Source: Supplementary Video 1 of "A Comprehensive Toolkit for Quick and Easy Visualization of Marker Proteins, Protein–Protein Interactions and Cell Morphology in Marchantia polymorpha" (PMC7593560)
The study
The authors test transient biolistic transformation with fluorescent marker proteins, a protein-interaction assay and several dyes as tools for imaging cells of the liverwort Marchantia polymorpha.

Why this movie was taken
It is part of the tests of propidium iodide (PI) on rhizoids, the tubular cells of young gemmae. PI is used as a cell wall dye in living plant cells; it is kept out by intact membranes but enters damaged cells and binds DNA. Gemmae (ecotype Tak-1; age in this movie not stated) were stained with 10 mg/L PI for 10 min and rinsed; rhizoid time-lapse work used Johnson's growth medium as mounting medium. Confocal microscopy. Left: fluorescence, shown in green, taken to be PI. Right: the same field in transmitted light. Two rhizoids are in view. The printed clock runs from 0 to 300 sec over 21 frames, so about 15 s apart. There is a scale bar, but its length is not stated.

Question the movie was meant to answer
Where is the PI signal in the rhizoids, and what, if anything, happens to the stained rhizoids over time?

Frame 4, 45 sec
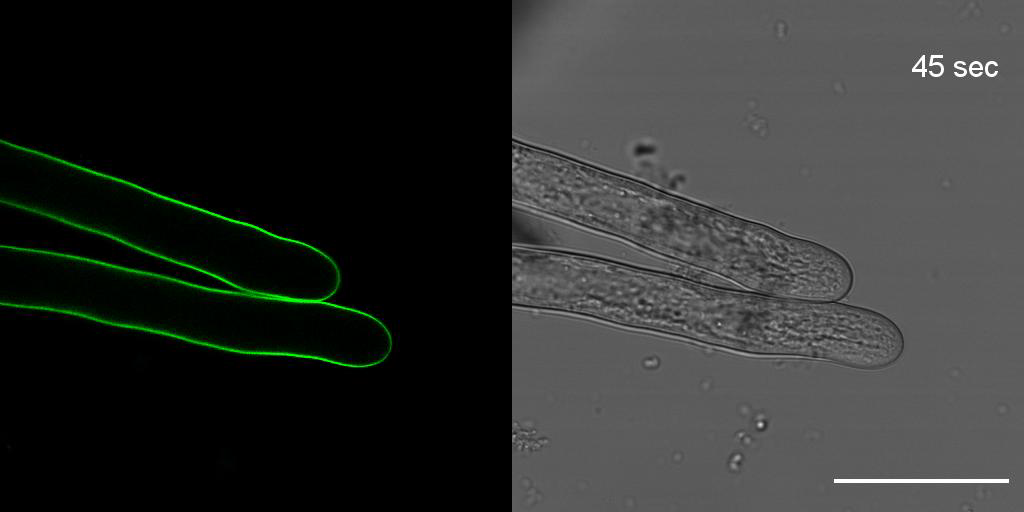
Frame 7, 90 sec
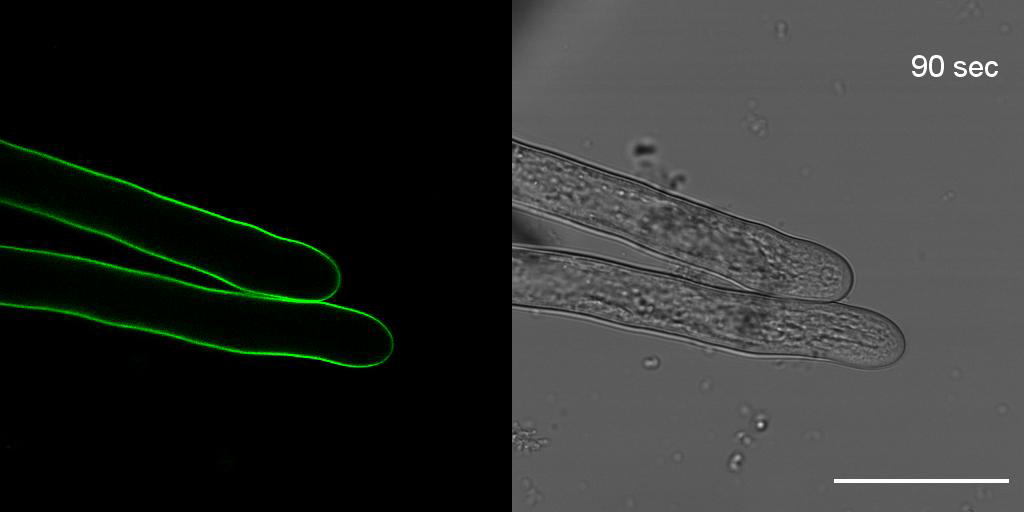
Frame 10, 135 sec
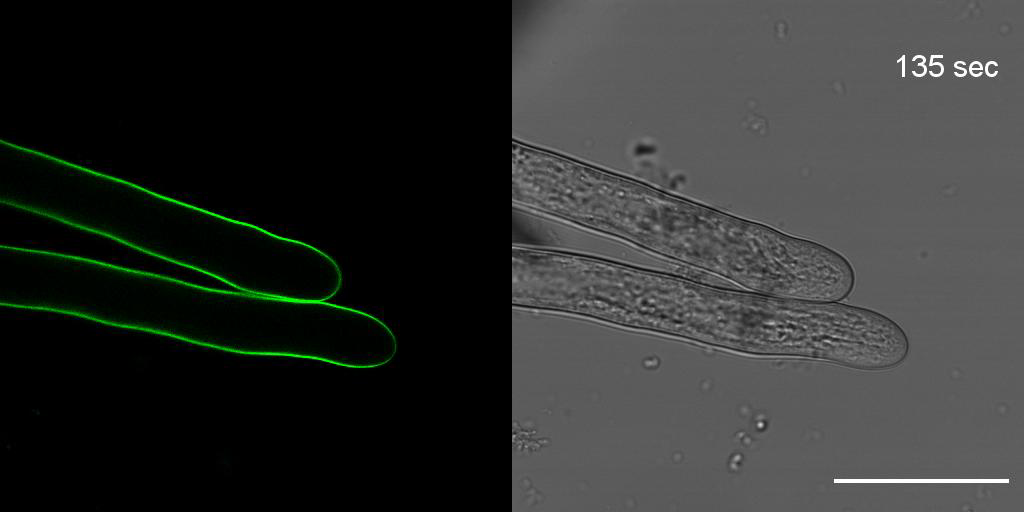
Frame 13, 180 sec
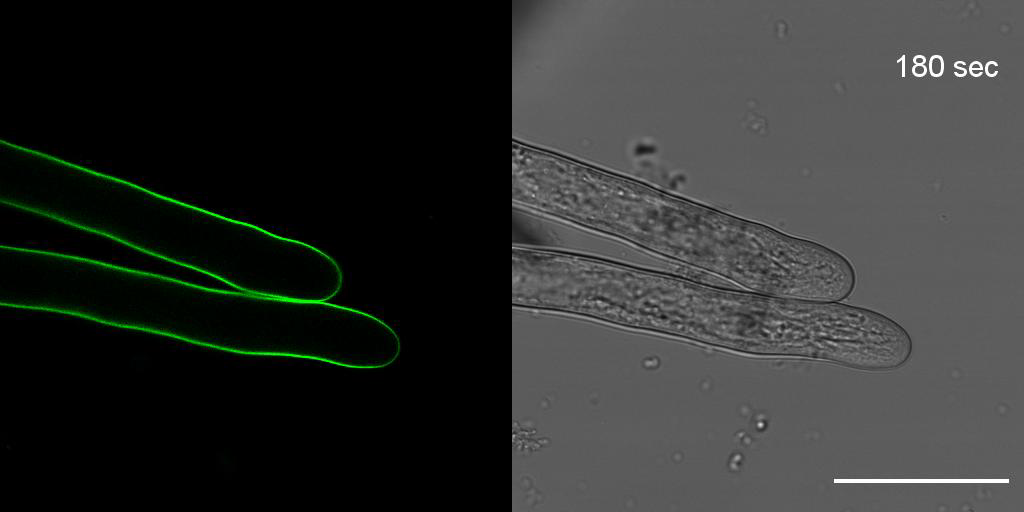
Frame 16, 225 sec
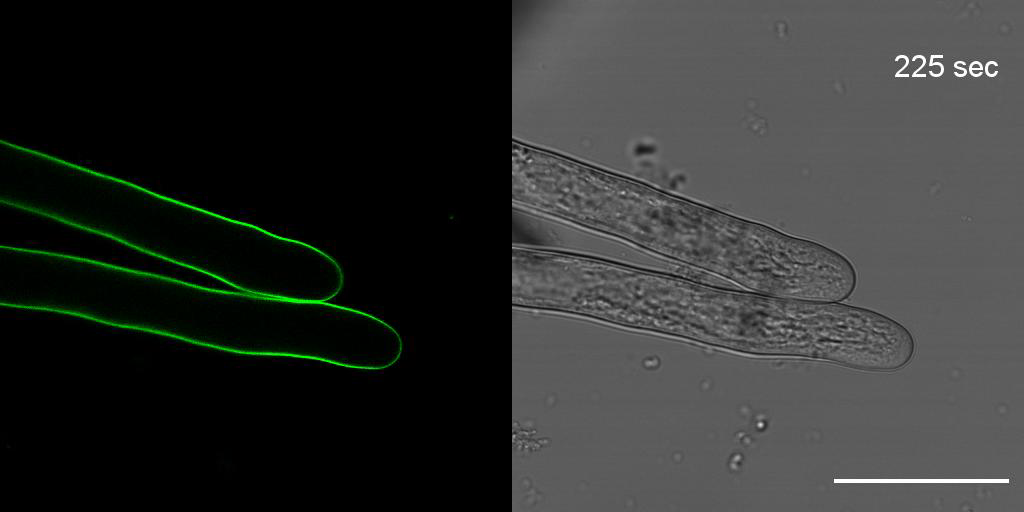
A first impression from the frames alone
Apical PI falls during a growth burst and recovers as growth slows, apparently lagging the growth peak. Seen: the longer cell's apex accelerates to a maximum around 135-165 s. PI over its dome is faintest at 150-165 s, then returns to about its starting level by 300 s while the flanks stay bright. The shorter cell's dome dims slightly as it speeds up late. Known: in lily pollen tubes apical PI is used as a readout of wall material and secretion, with stretching as a complication. Inference: wall yielding leads and wall supply or pectin de-esterification follows, so the two are briefly out of step in a liverwort rhizoid. The lag is only one or two frames, so its sign is less certain than the inverse relation.

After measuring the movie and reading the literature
Rhizoid tip wall dims while growing fast
In one liverwort rooting hair, the dye in the wall at the very tip fell by over 40 % during a threefold burst of growth and returned at the tip as growth slowed, while the shoulders behind the tip stayed dim.

A rhizoid grows only at its domed tip, where the wall must be stretched and rebuilt at once. In one of the two rhizoids in this movie, extension is not steady. Its edge in transmitted light, which owes nothing to the dye, accelerates about threefold, peaks near 140 s and slows. Meanwhile propidium iodide at the pole, integrated across the wall, falls by 43 % and returns. Speed and pole signal are inversely related, and surrogate series with the same rhythm rarely match this (detrended r -0.94, P = 0.003). The main observation is confirmed, in 1 of 2 cells and one burst.

Three parts of the reading must be narrowed. The delay of the dye minimum, 6-14 s, is shorter than one frame, so the order is unresolved. Recovery is complete only at the pole: within 30 px to either side less than half of the loss returns, and the upper shoulder stays dim. The second rhizoid dims by 19 % as it speeds up, but its line broadens and the relation is not significant once trends are removed.

The dip is not drift, bleaching or saturation. Focus is an unlikely cause of the dip, because line width hardly changes while the integrated signal nearly halves. Focus may add to the late gain, when the line narrows and the transmitted-light edge sharpens.

A simple budget treats the dome as a stretching shell. Stretch alone would have diluted the stain somewhat more than observed. Net supply comes out near zero during acceleration and higher after about 138 s. With late frames left out, a supply step fits better than a direct rule linking dye to speed in two of three windows, and ties in the third. Over the whole movie, the direct rule with an added late gain fits as well. So 'stretch outran supply' is the best account of the dip, and 'supply stepped up at the growth peak' remains a hypothesis. The low signal appears later further from the pole, as thinned wall left behind would. Pectin de-esterification is untested, as are added wall and late staining as separate causes.

The source paper shows one still and says stained rhizoids keep elongating. In lily pollen tubes, tip PI oscillates with growth and is reported to lead it. I found no such time course in a bryophyte. Many rhizoids, second-scale imaging, z-stacks and a secretion reporter would decide.

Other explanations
1. Focus or tilt (8 % for the dip; 40 % as part of the late gain). For: later the pole line narrows and transmitted-light edge contrast rises from 41 to 52, and the lower flank moves. Against, for the dip: peak and integrated signal fall together at nearly constant width; shank and debris are steady; shoulders stay dim after the pole recovers.
2. New wall not yet reached by dye after rinsing (20 % as contributor). For: the gemmae were rinsed. Against: the pole regains its signal within about 2 min while still growing, so dye was available; late staining cannot be told from late supply.
3. Changed binding (calcium, pH, pectin charge) without change in amount (20 % as contributor). For: PI competes with calcium for acidic pectin, as stated in PMC5371762. Nothing here tests it.
4. Instantaneous inverse dependence on speed, with no separate supply event (35 % against the supply step). For: the static-plus-late-gain fit and the ±5 px tie. Against: it is worse for ±10 and ±15 px windows, frames 1-16.
5. Dome geometry: the tip narrows at the burst (chord 10 px back 37.3 to 33.8 px) and is blunter later (38.5). Probably part of the process; an optical effect alone is unlikely.
6. Bleaching, drift, saturation, spliced frames (<3 %): checks. Display gamma is unknown, so percentages are in display units.

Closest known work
Nearest opened: PMC5371762 (passages). In lily pollen tubes tip PI oscillates with growth, is treated as a marker of wall amount and secretion, and anticipates growth by about 100° (citing McKenna 2009). Same: tip PI varies with growth rate. Differs: repeated oscillations in an angiosperm with the PI peak leading. Left as new: one near-antiphase burst in one liverwort rhizoid, with recovery confined to the pole.
PMC9882835 (passages opened): Aspergillus tip wall thickness, speed and vesicles fluctuate 10-20 % without systematic cross-correlation; temporal delays between secretion and expansion can change thickness transiently. Differs: fungus, and small fluctuations.
PMC6092427 (passages opened): states that apical wall accumulation precedes maximum elongation in lily.
PMC8177534 (passages opened): PI-stained Marchantia rhizoids used for shape; no PI-growth time course in the passages found.
PMC5293803 (passages opened): pollen tube review that leaves growth oscillation aside.
McKenna 2009 and Rounds 2011: seen only as cited; ids PMC2782290 and PMC3165861, recalled from memory, are not in the open collection.
Searches found no bryophyte PI-growth time course; closed papers were not searchable.

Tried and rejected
A resolved lag of PI behind growth: rejected, since all estimates (6-14 s) are under one frame. Full recovery of the whole dome: rejected, since within ±30 px only 46 % of the loss returns. Perfectly steady flanks: true in place, not in the moving tip frame. The second rhizoid as independent confirmation: rejected (detrended P = 0.06, line broadening). Constant or delayed speed-proportional supply: poor fits. Supply step as unique explanation: rejected. First contour of the upper rhizoid followed the contact with its neighbour and was discarded; rays limited to the free dome were used. A stretch model for the upper rhizoid needed an assumed radius and was uninformative. Drift, bleaching, saturation, repeated frames: not found.

